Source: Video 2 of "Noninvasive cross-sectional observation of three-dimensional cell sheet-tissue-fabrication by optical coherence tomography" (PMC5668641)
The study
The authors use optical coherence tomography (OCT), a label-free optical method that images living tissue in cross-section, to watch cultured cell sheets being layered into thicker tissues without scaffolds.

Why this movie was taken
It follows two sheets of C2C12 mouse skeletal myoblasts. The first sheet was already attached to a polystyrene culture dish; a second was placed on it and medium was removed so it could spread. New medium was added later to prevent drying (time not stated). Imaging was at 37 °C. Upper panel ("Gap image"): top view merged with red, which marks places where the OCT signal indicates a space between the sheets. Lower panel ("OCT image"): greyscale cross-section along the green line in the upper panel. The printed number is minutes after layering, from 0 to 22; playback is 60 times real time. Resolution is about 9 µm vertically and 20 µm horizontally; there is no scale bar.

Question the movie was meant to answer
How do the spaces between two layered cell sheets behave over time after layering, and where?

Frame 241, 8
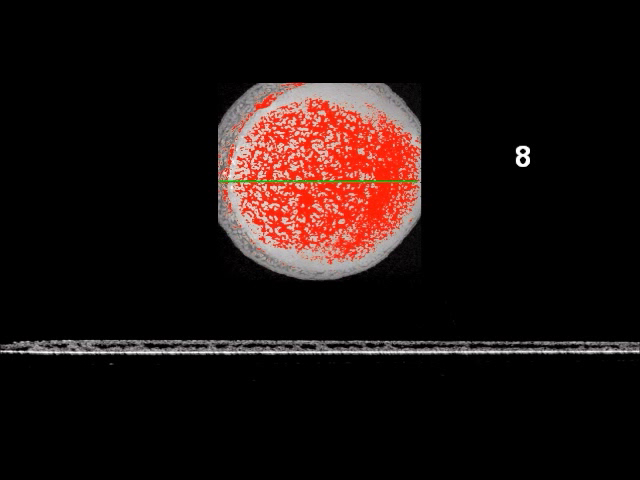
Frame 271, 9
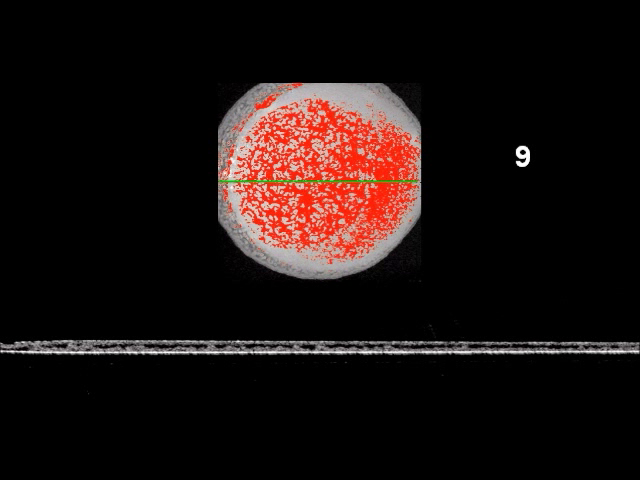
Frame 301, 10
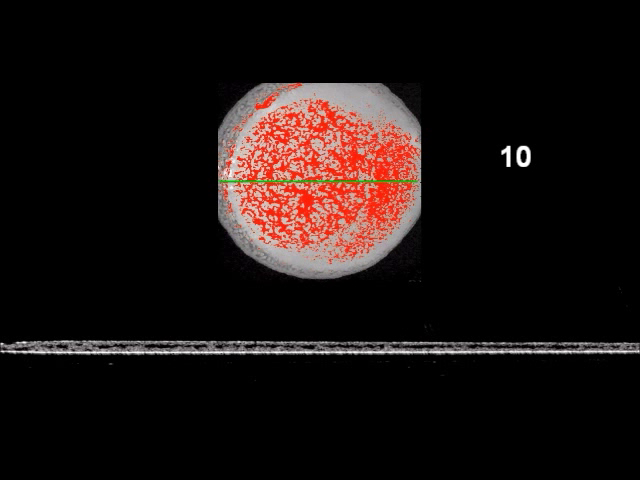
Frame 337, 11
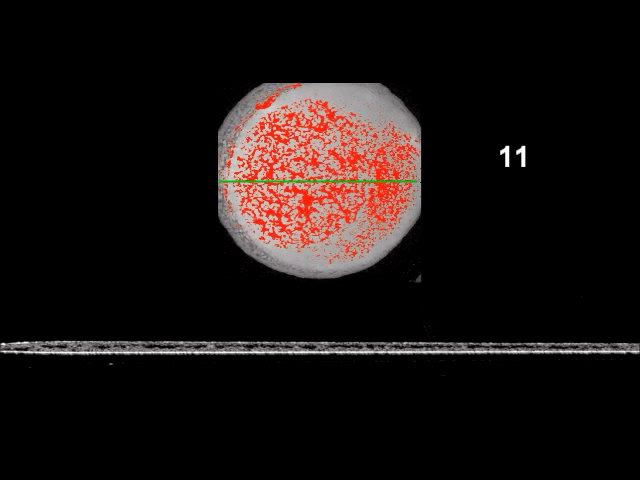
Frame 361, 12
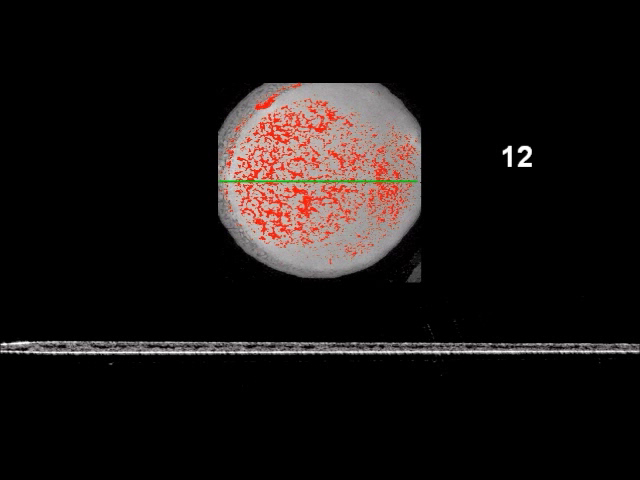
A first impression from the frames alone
Some of the 'gap' may be liquid above a bumpy bilayer, with contact islands marking cell bumps that reach the liquid surface. Frames: the wavy top line becomes flat, the gap and stack height then decline together, and the islands stay in place. After flooding, the flat line is gone and cobbles stand largely where islands were. The stack does not regain height and no gap layer returns. Inference: from about minute 5 the top line may be partly the air-liquid surface, so that part of the gap signal would report film thickness over the tissue. This would explain fixed islands, loss of height and lack of reopening without any sheet-to-sheet closure at those sites. The alternative is real inter-sheet medium with a liquid film merely levelling the surface. The middle broken line in cross-section at minutes 8-13 could be the upper sheet or the lower one. This would change how the movie's main measurement is read.

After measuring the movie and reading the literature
The gap lies between sheets, not above them
In the one recording of two stacked muscle-cell sheets, the top surface goes flat while medium is withdrawn and turns bumpy again when medium returns, but the measured gap stays beneath the layer identified as the upper sheet, so it is most likely trapped liquid between the sheets and not liquid lying over them.

Two myoblast sheets are layered and the medium is withdrawn. Does the red gap signal show space between them, or liquid lying over sheets that have already joined? The first reader proposed that from about minute 5 the flat top line may be the liquid surface. Direct proof either way is missing: nothing is labelled, and there is one double-sheet movie.

Much of the description holds. The surface flattens, noisily, from SD 0.66 px to about 0.2 px, starting in the first minutes. Gap and height fall together, islands stay in place, and flooding leaves a bumpy stack without a gap layer. That bumps stand on former islands is only modestly supported. That height does not recover is wrong: it rises 17% left and 22% right from min 19 to 22, although the view is reframed at min 22.

The interpretation is not supported. The gap band does not move: in 400 of 402 columns at min 8 its centre is within 2 px of its place at min 1, when the layer above it is what Fig. 2A labels the second sheet. There is also too little material beneath it. At min 8 the lower layer is thinner than three quarters of the finished stack in 320 of 407 columns; in 28 it is as thick or thicker, which speaks against this reading locally. Total scattering thickness stays nearly constant to min 13 while the dark space shrinks, as expected if medium leaves from between two sheets. A clear band inserted above the upper sheet is found in over 90% of columns to min 10; real frames show one in under 4%.

Video 1 gives a partial control. Of 62 single-sheet columns without red at 2 min, 53 thin by at least 2 px by 18 min and 2 show red later. That sheet is smoother and of another cell type, so it is not the exact test.

Weak points remain. The top layer is about as wide as a bright interface would look at this resolution, and the surface and roof of the gap lose their correlation, as a levelling liquid would cause.

The likely mechanism, untested, is ordinary: a draining film flattens the upper sheet and helps expel trapped medium. Capillary levelling, liquid over airway cells and closure of inter-sheet spaces with time or centrifugation are all known. The paper reports the closure but not the flattening. Its main measurement need not be reread.

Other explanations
1. The flat top line is the air-liquid surface over a bilayer already joined, so gap equals film thickness (the finding). For: flat, brighter top from min 8-9; fixed islands; top and roof decoupled; 28 of 407 columns where the lower layer could hold the whole stack. Against: gap band unmoved in 400 of 402 columns, lower layer too thin in 320 of 407, constant scattering thickness. Probability about 0.08 for most of the gap; a small local share is not excluded.
2. Gap between sheets plus a thin or merged liquid film on the upper sheet that levels the surface. For: flattening, brightening, decoupling. Against: no resolved clear band. Compatible with the preferred account and leaves the gap map unchanged. About 0.6.
3. Flattening by cell spreading or tension alone. For: same timing as closure. Against: relief is back in the first frames after flooding, fast for remodelling. About 0.2. Untested.
4. Threshold or resolution artefact: the last gap falls below 9 um or is hidden as scattering brightens. For: the inserted-band test weakens late. Against: the dish row stays at 217-230 until the min-22 reframing, where it is 210-217, and height falls by about the gap lost. Contributes near the end only, about 0.1.

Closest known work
Nearest: PMC5343287 (opened), same group, OCT of double-layered iPS cardiac sheets. Same: many inter-sheet spaces remain after medium removal, some at 15 min and hardly any at 30 min; centrifugation removes most in 3 min. Differs: other cells; no film or flattening analysis in the passages read.
PMC5668641 (source, opened): reports the closure as inter-sheet space; no liquid-surface discussion.
PMC3553101 (opened): micro-OCT measures liquid depth over airway cells and notes that most OCT systems lack the resolution. Same: a low-signal liquid layer above cells can be seen. Differs: micrometre resolution, no stacked sheets.
PMC8704472 (opened): OCT of a wrinkled liquid surface levelled by surface tension. Differs: no cells.
Left as new: only the measured two-stage height loss and the flattening and return of relief in this one movie.

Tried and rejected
- Gap as film above joined sheets: not supported by band position, lower-layer thickness and inserted-band control.
- Top-layer thickness as proof of a sheet: withdrawn as decisive, since the dish line itself spreads over several rows.
- Width of a true liquid surface above flooded tissue: attempted in a check, but the window included the top-view panel, so the widths are invalid and not used. The thin broken line in Fig. 2B is taken as the liquid surface by inference only.
- Post-flood bumps as first-sheet bumps: r only 0.12-0.31 with best lags mostly at the edge of the search range. Against the original upper surface r is 0.38-0.40 at min 22 (lag -4) but weak at min 19-21.
- Early island maps (min 1-8) against post-flood brightness: best values negative and no better than controls.
- First inserted-band script failed, rerun; width 1-3 px made no difference, so it tests presence only.
- Gap thickness after min 13 in a check rests on very few columns and is not used.

